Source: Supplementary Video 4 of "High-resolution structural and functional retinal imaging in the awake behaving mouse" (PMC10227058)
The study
The authors fix the head of an awake mouse with an implanted headplate, leave it free to walk on a wheel, image its retina with commercial and adaptive optics scanning ophthalmoscopes, and compare the awake and anaesthetised states.

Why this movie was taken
It is part of the measurement of gaze position in awake, head-fixed mice (C57BL/6J background, exact line not stated; pupil dilated, no anaesthesia). A commercial scanning laser ophthalmoscope, focused on the nerve fibre layer, films the retina in greyscale without adaptive optics, at 8.8 frames per second in the paper's gaze recordings. Top left: live retina with clock; three rectangles are tracking templates, chosen on features such as the optic disc and vessel junctions, and red marks the one with the highest correlation at that moment. Top right: registered montage built up over time, with circles for tracked retinal position, coloured by time. Bottom: horizontal (X) and vertical (Y) retinal offset in degrees. Duration 60 s. Scale bar 5°.

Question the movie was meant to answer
How does the retina's position change over one minute in an awake, head-fixed mouse, in which directions, how far and how often?

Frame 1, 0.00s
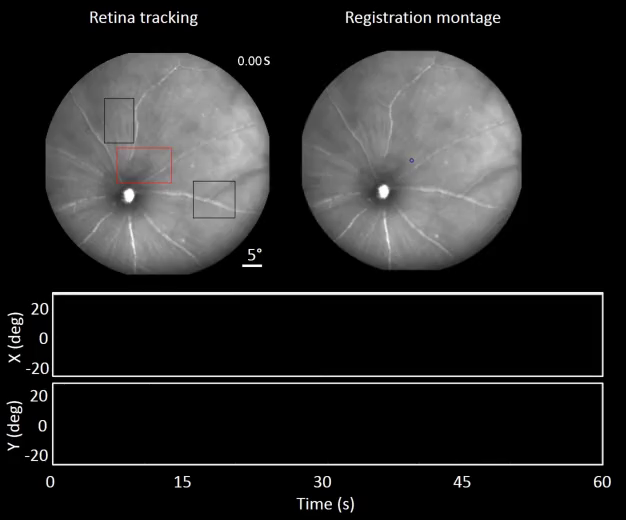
The system is the eye of an awake mouse, turned in its orbit by six extraocular muscles under brainstem control. The retina is fixed to the inside of the globe, so its landmarks report eye rotation directly. Blood vessels radiate from the optic disc, where the retinal vasculature enters and leaves and ganglion cell axons exit. Fine striations between the vessels are bundles of those axons, seen by reflected light because the focus lies in the nerve fibre layer.

Mice lack a fovea, so gaze shifts do not aim a small high-acuity spot. In other work, freely moving mice largely use eye movements to stabilise the image against head motion, and make fast resetting saccades coupled to head turns. Head-fixed mice still make saccades, mostly horizontal and often linked to attempted head turns. With the headplate removing most head rotation, this recording asks how often, how far and in which direction the eye moves by itself.

For now the eye supplies only a starting position: one circle on the montage and empty offset traces. Continuous, unsheared vessels suggest it held fairly still during this scan of roughly 0.1 s. The disc lies off-centre in the field, which reflects eye and instrument alignment and does not by itself show a gaze shift.

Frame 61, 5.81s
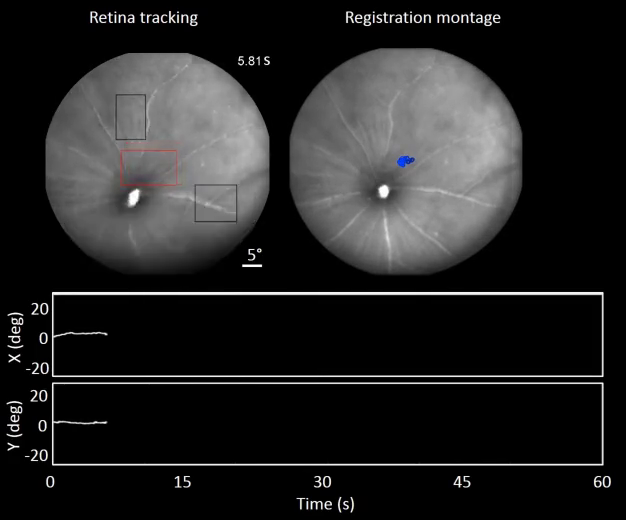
The eye first drifts slowly, then holds, and is caught in a fast movement at the end. Over about 2 s the retina shifts 2-3° horizontally while vertical offset stays within roughly 1°. That is too slow for a saccade, so it probably reflects gradually changing tone in the horizontal extraocular muscles, though slight head or body motion could contribute. The eye then holds for several seconds with only small jitter, as expected when brainstem integrator neurons sustain motor neuron firing.

At 5.81 s the optic disc is stretched and slanted, and the tracked regions no longer shift together: retina above the disc keeps its drifted position, while the vessel beside the disc is back near its starting position. The eye therefore moved about 2° within one scan, tens of degrees per second if lines were scanned sequentially. Inferior vessels also fade into shadow, so a blink with globe retraction is plausible, but a saccade that misaligns the pupil with the beam would look similar.

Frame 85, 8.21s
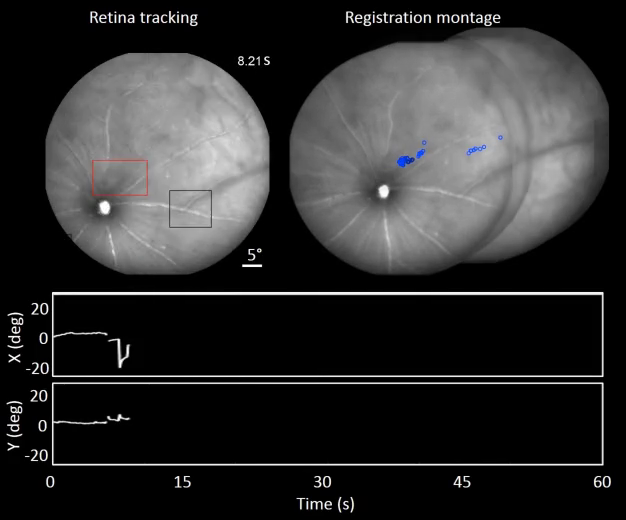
The eye blinks, then makes saccades that are mostly horizontal. At 6.04 s the upper retina is still black while the lower retina is lit, continuing the shadow that closed over the inferior retina in the earlier scan. Darkness that follows the scan lines is what a lid crossing the beam for a fraction of a second would give. The disc comes out about 6° across and 4-5° lower in the field. Most of the vertical shift fades within 0.4 s, but the horizontal shift eases only about 1° in the next second, so a passing deflection by the blink probably combined with a saccade or a reset of horizontal tone.

Between 7.18 and 7.41 s a much larger saccade carries the retina about 17° horizontally with about 3° of vertical change, taking the disc to the edge of the field. Illumination does not fall, so gaze shifts this large do not by themselves darken the scan. A burst in horizontal motor neurons probably drives it, perhaps with an attempted head turn, which the movie cannot show.

The retina then slides back about 4° in 0.6 s, as if sustained firing is too weak to oppose elastic orbital tissue, before a fast return step of 9-10° leaves it near -6°. The excursion brings more of a broad, dark, blurred vessel into view, probably choroidal or ciliary and lying deeper than the focal plane.

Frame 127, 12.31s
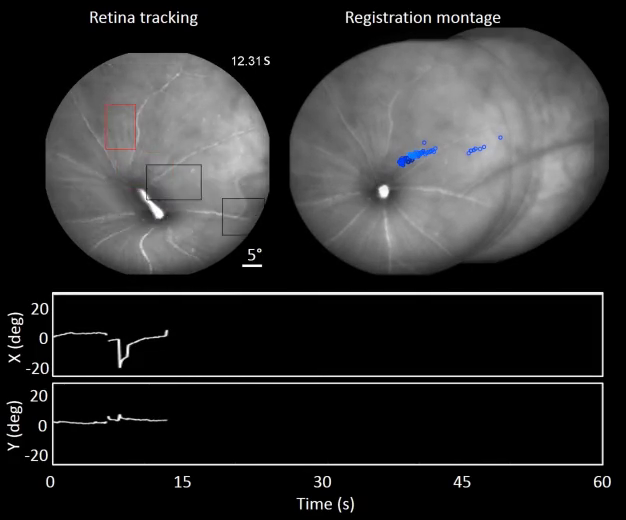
The eye relaxes back toward its starting position, then makes another horizontal saccade. Over about 4 s the retina recovers roughly 6° horizontally, from about -6° to near 0°, with the rate falling along the way, while vertical offset eases by only 1-2°. This decelerating return is what a leaky neural integrator would give: in other work, prepositus and vestibular neurons hold eccentric gaze, and as their firing decays, elastic orbital tissue recentres the globe. Slow visual or postural influences are not excluded.

At 12.31 s the eye moves within one scan. Retina above the disc stays put, while the disc's lower end and the vessel beside it are shifted about 7° in the direction of the drift and about 3° downward in the field. If lines were scanned sequentially, the disc's slant implies hundreds of degrees per second. Inferior vessels are bent and less displaced, suggesting overshoot and partial slide-back, and they remain visible, which favours a saccade over a lid closure. The downward component resembles the deflection seen with the 6 s blink, so a brief globe twitch may have accompanied the saccade.

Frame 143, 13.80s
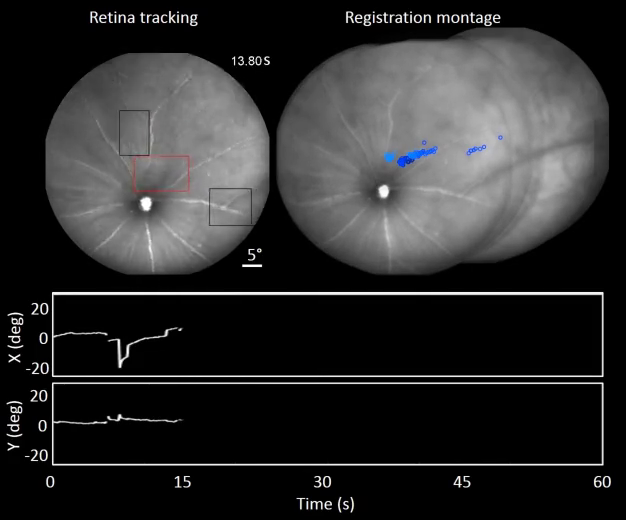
The saccade lands, and the eye then holds eccentrically until it is interrupted by a probable blink. By 12.43 s the disc is compact and about 2-3° short of its furthest position in the sheared scan, and the 3° downward shift has gone, so both an overshoot and a brief vertical deflection have already relaxed. The eye then drifts only about 1-1.5° horizontally over 0.8 s, so motor neuron firing nearly balances orbital elasticity at roughly +6°. This drift runs onward past the starting position, so my earlier account needs a correction: that position need not be the eye's mechanical rest point.

At 13.68 s the upper retina is blacked out while the inferior retina is dimly visible, with the disc about 4° across and 5° down from its held position. By 13.80 s illumination is restored and the eye lies within about 2° of where it was on each axis. A lid briefly blocking the beam fits best, because light returns partway down the scan. In mammals retractor bulbi can pull the globe back during blinks, which may explain the transient shift; in people blinks also rotate the eye down and toward the nose before it returns [PMC10466800]. The lid itself is not seen, and a gaze shift that misaligned the pupil is less likely, since the much larger 7.3 s saccade did not darken the field.

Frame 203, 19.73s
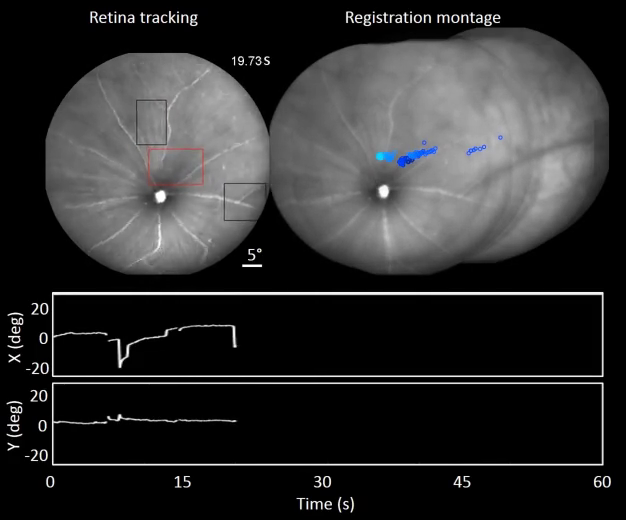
The eye settles, holds for nearly five seconds, then launches another horizontal saccade. In the first second after the probable blink, the disc recovers about 3° horizontally along the earlier drift path and the upper retina brightens fully, which supports a transient interruption. Horizontal offset then levels near +8° while the disc stays about 1° below its starting height. A slow drift that decelerates to a stop suggests that orbital elasticity and tonic motor neuron firing balance around here. I therefore revise my "eccentric" hold: +8° may lie near the eye's null position, with the starting point itself off-centre.

At 19.73 s the disc and superior retina remain in place, but the inferior vessels bend sharply sideways near the end of the scan, by roughly 8°. If lines were scanned sequentially, that is several hundred degrees per second. The trace falls about 13-15°, in the direction of the 7.3 s saccade, with almost no vertical change. Horizontal burst neurons probably drive it; visible inferior vessels argue against a blink.

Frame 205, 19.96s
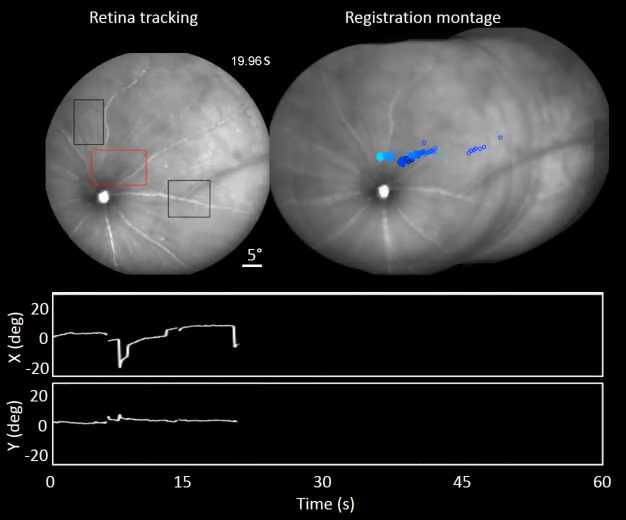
The saccade lands, having carried the eye about 15° almost purely horizontally; the disc keeps its height to within half a degree. Straight inferior vessels show that their earlier sharp bend was motion. The 8° seen then was a movement still in flight, completed within about two scans.

The trace, plotted slightly ahead of the retina, already recovers 1-2° after landing. Sustained motor neuron firing therefore again looks too weak to hold the new position against orbital elasticity, though so short a stretch cannot show how far the eye will slide. The vessel pattern also tilts a few degrees around the disc; slight torsion is possible, but so is distortion of the curved retina viewed off-axis or residual motion during the scan.

The eye has again turned peripheral retina into view. The same broad, dark, blurred vessel returns with it, which supports a fixed, deeper structure. Illumination stays even, so no blink is apparent.

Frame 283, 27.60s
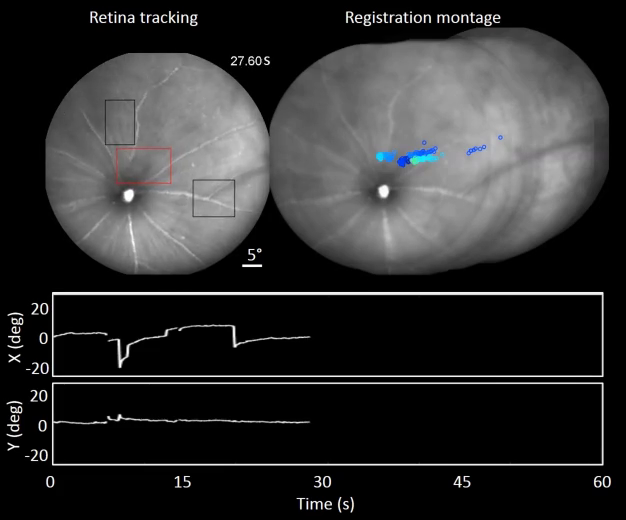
The eye drifts back from its saccadic landing point and settles, with no further saccade or blink evident over 7.6 s. The disc recovers about 4° in the first 1.25 s, roughly 2° over the next 2.7 s, then stays within about 1°, ending near 0° while vertical offset changes by about 1° or less. This steep-then-slow return again fits motor neuron firing that starts too weak for the new position, plus a leaky integrator and viscoelastic orbital tissue recentring the globe. Slow visual stabilisation could also contribute.

The earlier recovery also slowed near 0°, so two returns from the same side point to a balance near the starting position. That weakens +8° as a fixed null. The eye was probably either held there by tonic drive, or its set point moved with visual, postural or arousal state, none of which the movie measures.

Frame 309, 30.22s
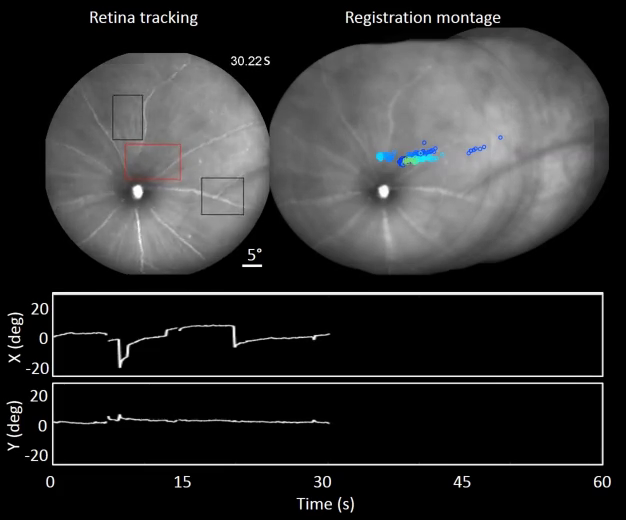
The eye stays near its starting position but is jolted once and then begins creeping past it. Near 28.5 s the trace shows a brief dip of about 1° or slightly less horizontally with a vertical blip near 1°. The disc is still in place at 28.40 s and by 28.63 s comes out about 1.4° farther along the earlier drift direction. It holds within about 0.3° for the next second, then moves almost 1° more by 30.22 s, as the eye also shifts up to 1° vertically.

A transient on both axes followed by a small offset could be a brief twitch of the globe or a movement of the head or body, perhaps with a small corrective saccade. A partial blink is also possible, but the retina is evenly lit on either side of the event, so there is no positive evidence for one.

Because the eye did not stay at the balance point I inferred near its starting position, that was probably a pause, and a drifting set point now seems more likely.

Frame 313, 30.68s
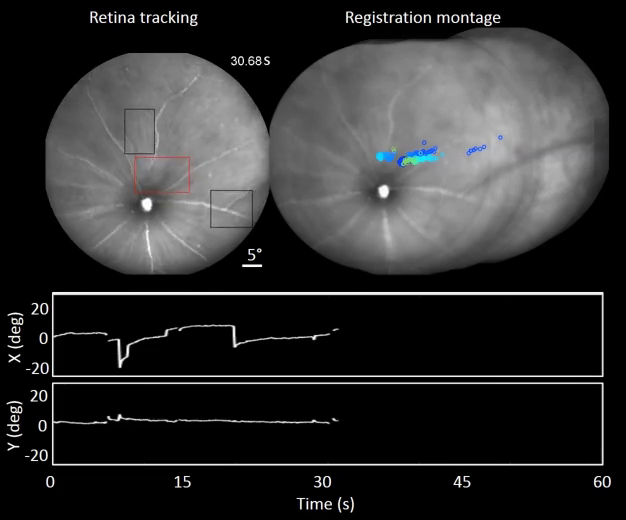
The eye makes a probable blink, the clearest so far, and comes out of it displaced. At 30.34 s the start of the scan is lit, then most of the retina goes dark and light returns only faintly at the bottom, as if a lid closed and began to open within one scan. The disc is only faintly visible, nearly 8° lower in the field with less than 1° of horizontal change. By 30.68 s illumination is even and the vessels are straight, but the disc remains about 2.4° horizontally and 3° vertically from where it was. The trace breaks across this interval, so the path back is unseen.

A lid crossing the beam would explain the darkness. Downward disc displacement also accompanied the 6 and 13.68 s blackouts, as if globe retraction and vertical muscle co-activation rotate the eye during a blink. A gaze shift misaligning the pupil is not excluded, but the large saccades so far left illumination even.

The vertical offset is already easing in the short trace segment after the gap, suggesting slow relaxation, and so it resembles the vertical step that faded after the 6 s blink.

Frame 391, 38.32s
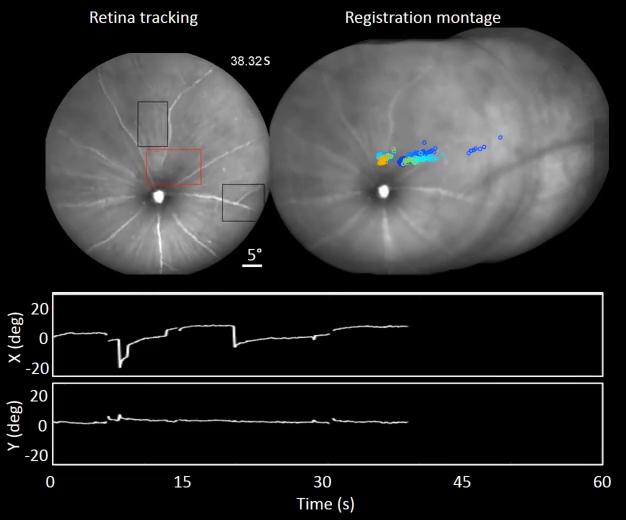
The eye recovers from the probable blink and settles into a second long hold near +8°, with no further saccade or blink evident. The disc rises about 2.5° and moves almost 3° horizontally within 2.5 s, most of it in the first second, then stays within roughly 1° on both axes for the next 5 s.

The two axes behave differently. The vertical offset returns almost to its pre-blink level, as expected if globe retraction and vertical muscle co-activation impose a passing deflection that orbital tissue and steady motor neuron firing undo. The horizontal offset instead moves farther from its pre-blink value of about +3°, so elastic return to that position cannot explain it; the blink probably coincided with a reset of horizontal tone.

Because the eye has now levelled near +8° twice, both times after a probable blink, I discounted that position too strongly at 27.60 s: it may be a recurring set point, though not the only one.

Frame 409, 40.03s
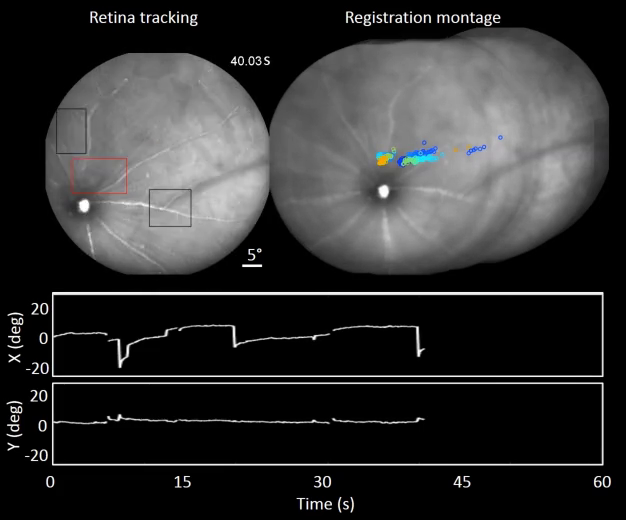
The eye holds near +8°, then makes its largest fast movement so far, a horizontal saccade with overshoot. The disc jitters by less than about 1° until 39.69 s. At 39.92 s the superior vessels are drawn out into long slants while the disc already lies about 23° away and 4° lower in the field, so the scan catches the movement in flight. By 40.03 s the vessels are straight and the disc is about 19° away horizontally and 2° vertically, having slid back almost 4° in about 0.1 s. Illumination stays even throughout, with no sign of a blink. A burst in horizontal motor neurons is the likely drive.

The trace, plotted about half a second ahead of the live retina, lands near -12° and recovers to about -7° in well under a second. That again suggests sustained firing too weak for the new position.

The three largest saccades share one direction but land near -20°, -6° and -12°, so they do not aim at one fixed orbital position. Attempted turns to one side could explain this, but body movement is unseen.

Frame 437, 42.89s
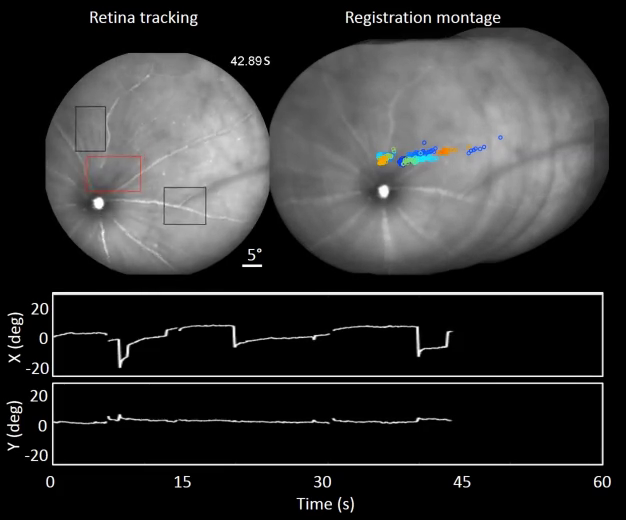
The eye slides back from its large saccade, then holds an eccentric position with much less drift. The disc recovers almost 3° horizontally within the first 0.6 s, then only about 1° over the next 2.3 s, with vertical change near 0.5°. The early slide fits a motor burst that carried the globe farther than sustained firing could hold, with viscoelastic orbital tissue pulling it back; a small corrective saccade between scans is also possible. Even illumination gives no sign of a blink.

Tonic firing in horizontal motor neurons then nearly balances orbital elasticity around -7°. After the 20 s saccade the eye lost about 4° in 1.25 s from a similar or smaller eccentricity, so I was too simple in invoking one leaky integrator around a fixed centre: holding strength, or the set point, probably varies.

The trace, running ahead of the live retina, already shows a fast horizontal step of about 10° to near +4°, with little vertical change. That looks like a saccade back toward the starting side, but the disc has not yet shown it.

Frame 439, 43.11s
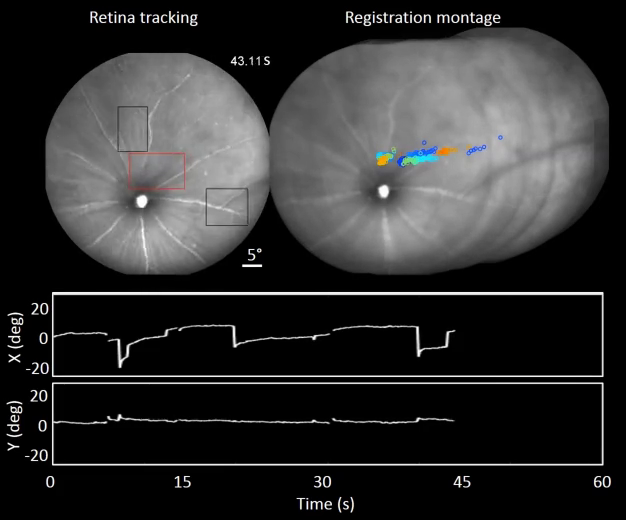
The eye ends its eccentric hold with a fast return saccade, confirming the step that the trace had shown in advance. The disc moves about 11° horizontally in 0.22 s, with only about 0.5° of vertical change. The retina above and beside the disc shifts by nearly the same amount, so the globe rotates as a unit. Straight vessels and even illumination show a completed movement and give no sign of a blink.

This is far too fast for the elastic recentring seen earlier, which was only about 1° over the preceding 2 s. A burst in the horizontal motor neurons opposing the 40 s saccade probably drove it.

The trace lands near +4° and then creeps slightly onward, without sliding back. The new tonic firing may roughly match this less eccentric position, or already pull toward a set point farther along, perhaps +8°. Although the three largest saccades share a direction, the eye also makes large ones the other way, so attempted turns to one side alone would not explain the pattern.

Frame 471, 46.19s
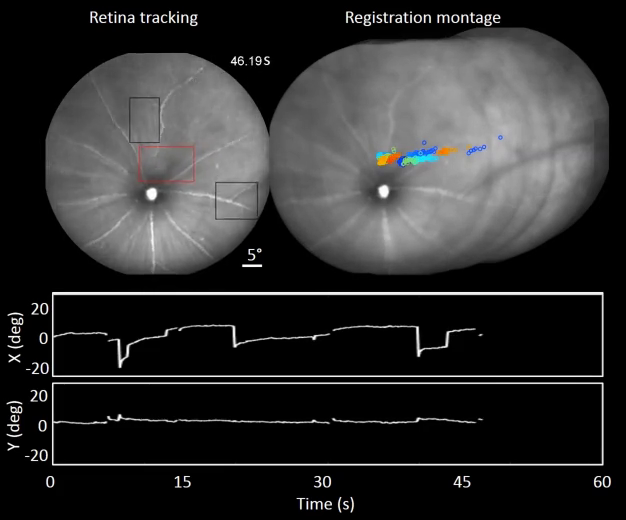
The eye glides onward after its return saccade, then nearly holds. The disc continues in the saccade's direction by about 2.5° over the first 2.2 s, most of it early, then shifts less than about 0.5° through 46.19 s. That decelerating onward drift supports the idea that tonic firing already pulled toward a set point farther along: the saccadic burst probably fell short of the new tonic level, and viscoelastic orbital tissue let the globe catch up. It slows near +6°, so it does not confirm +8° as a fixed balance point.

The disc also rises about 2°, a slow return of the vertical offset left by the 40 s saccade. Straight vessels and even illumination show a steady globe with no blink so far.

The trace, again ahead of the live retina, breaks and resumes about 4° back horizontally and 2° higher vertically. A gap with shifts on both axes resembles the 30 s probable blink, but the retina has not yet shown any darkening.

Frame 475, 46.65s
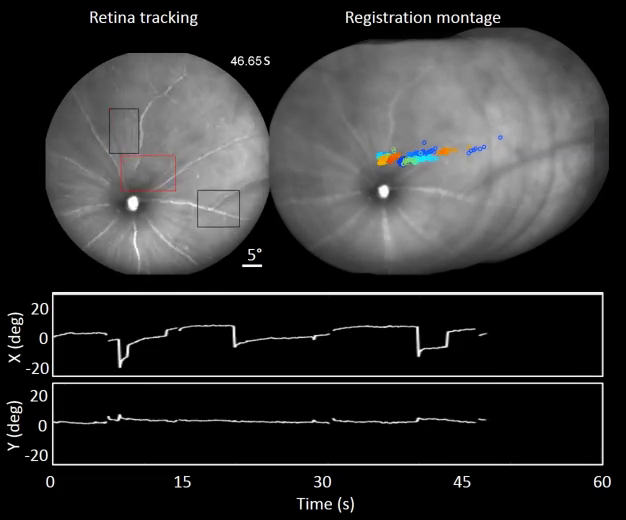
The eye makes another probable blink, bearing out the suspicion raised by the trace gap. At 46.42 s the upper retina is blacked out while the inferior retina stays visible, and the disc has jumped about 5° horizontally and 5° downward in the field. By 46.65 s illumination is restored. A lid briefly blocking the beam fits best, since the light returns partway down the scan, though a gaze shift misaligning the pupil remains possible.

The two axes recover differently. The disc regains about half of its vertical shift within 0.23 s but about 0.5° of its horizontal shift. The downward component recurs with all four blackouts, at 6, 13.7, 30.3 s and now, so it is probably part of the blink itself, perhaps globe retraction by retractor bulbi with vertical muscle co-activation. The slower horizontal component could be a saccade accompanying the blink or a reset of horizontal tone.

The trace, running ahead, already creeps back horizontally, favouring a partly transient displacement. The inferior vessel's slight bend hints that the globe is still moving.

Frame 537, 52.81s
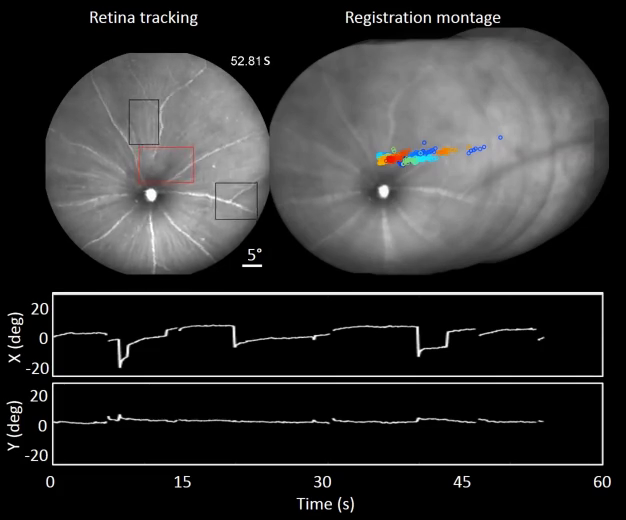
The eye recovers from the probable blink, then holds for about three seconds with no saccade or blink visible in the retina. The disc moves roughly 4° horizontally in 2.2 s and rises about 2°, most of it in the first second. From 49.62 s both axes stay within about 1°, and even illumination with straight vessels shows a steady globe.

This brings the eye back close to its pre-blink position, near +6°, on both axes. That weakens the lasting horizontal reset I suggested at 46.65 s: the blink more likely deflected the globe in passing, while viscoelastic orbital tissue and preserved tonic firing restored it, faster vertically than horizontally. Yet the 30 s blink was followed by drift beyond its starting offset, so a recurring set point around +6 to +8° would account for both recoveries.

The trace, again ahead, breaks near 53 s and resumes about 7° back horizontally with little vertical change. A blink or a saccade could do this; the retina does not yet show which.

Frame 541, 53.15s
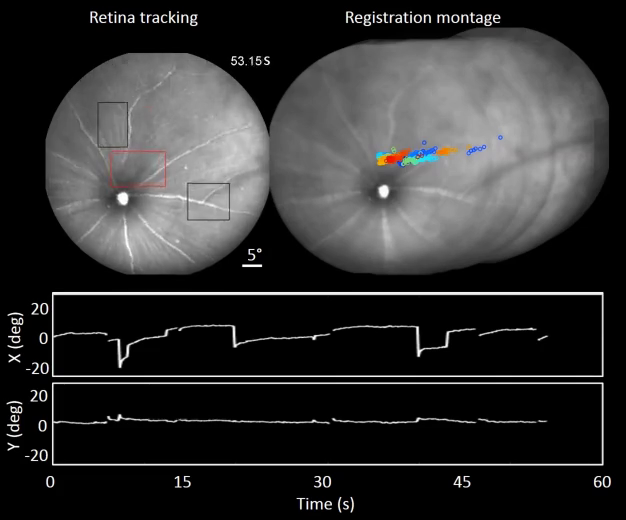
The eye makes another probable blink, which settles the source of the trace gap. At 53.04 s the upper retina is dark to dim, brightening steadily down the scan, and the superior vessels are faint; by 53.15 s illumination is even again. A lid clearing the beam fits best, though a saccade that briefly misaligned the pupil remains possible.

The disc is displaced about 8° horizontally and just over 1° downward at 53.04 s, and regains about 1° horizontally by the next scan. Within the dim scan the superior retina is shifted farther than the disc, about 10° across and 3° down, consistent with a globe already rebounding if lines were scanned from above.

The horizontal jump is larger than at 46 s but in the same direction, so globe retraction probably combines with horizontal muscle activity or a blink-linked saccade. The downward shift of the superior retina suggests that the vertical deflection of the earlier blackouts is present here too and has mostly relaxed by the time the scan reaches the disc. The early return suggests the displacement is partly transient.

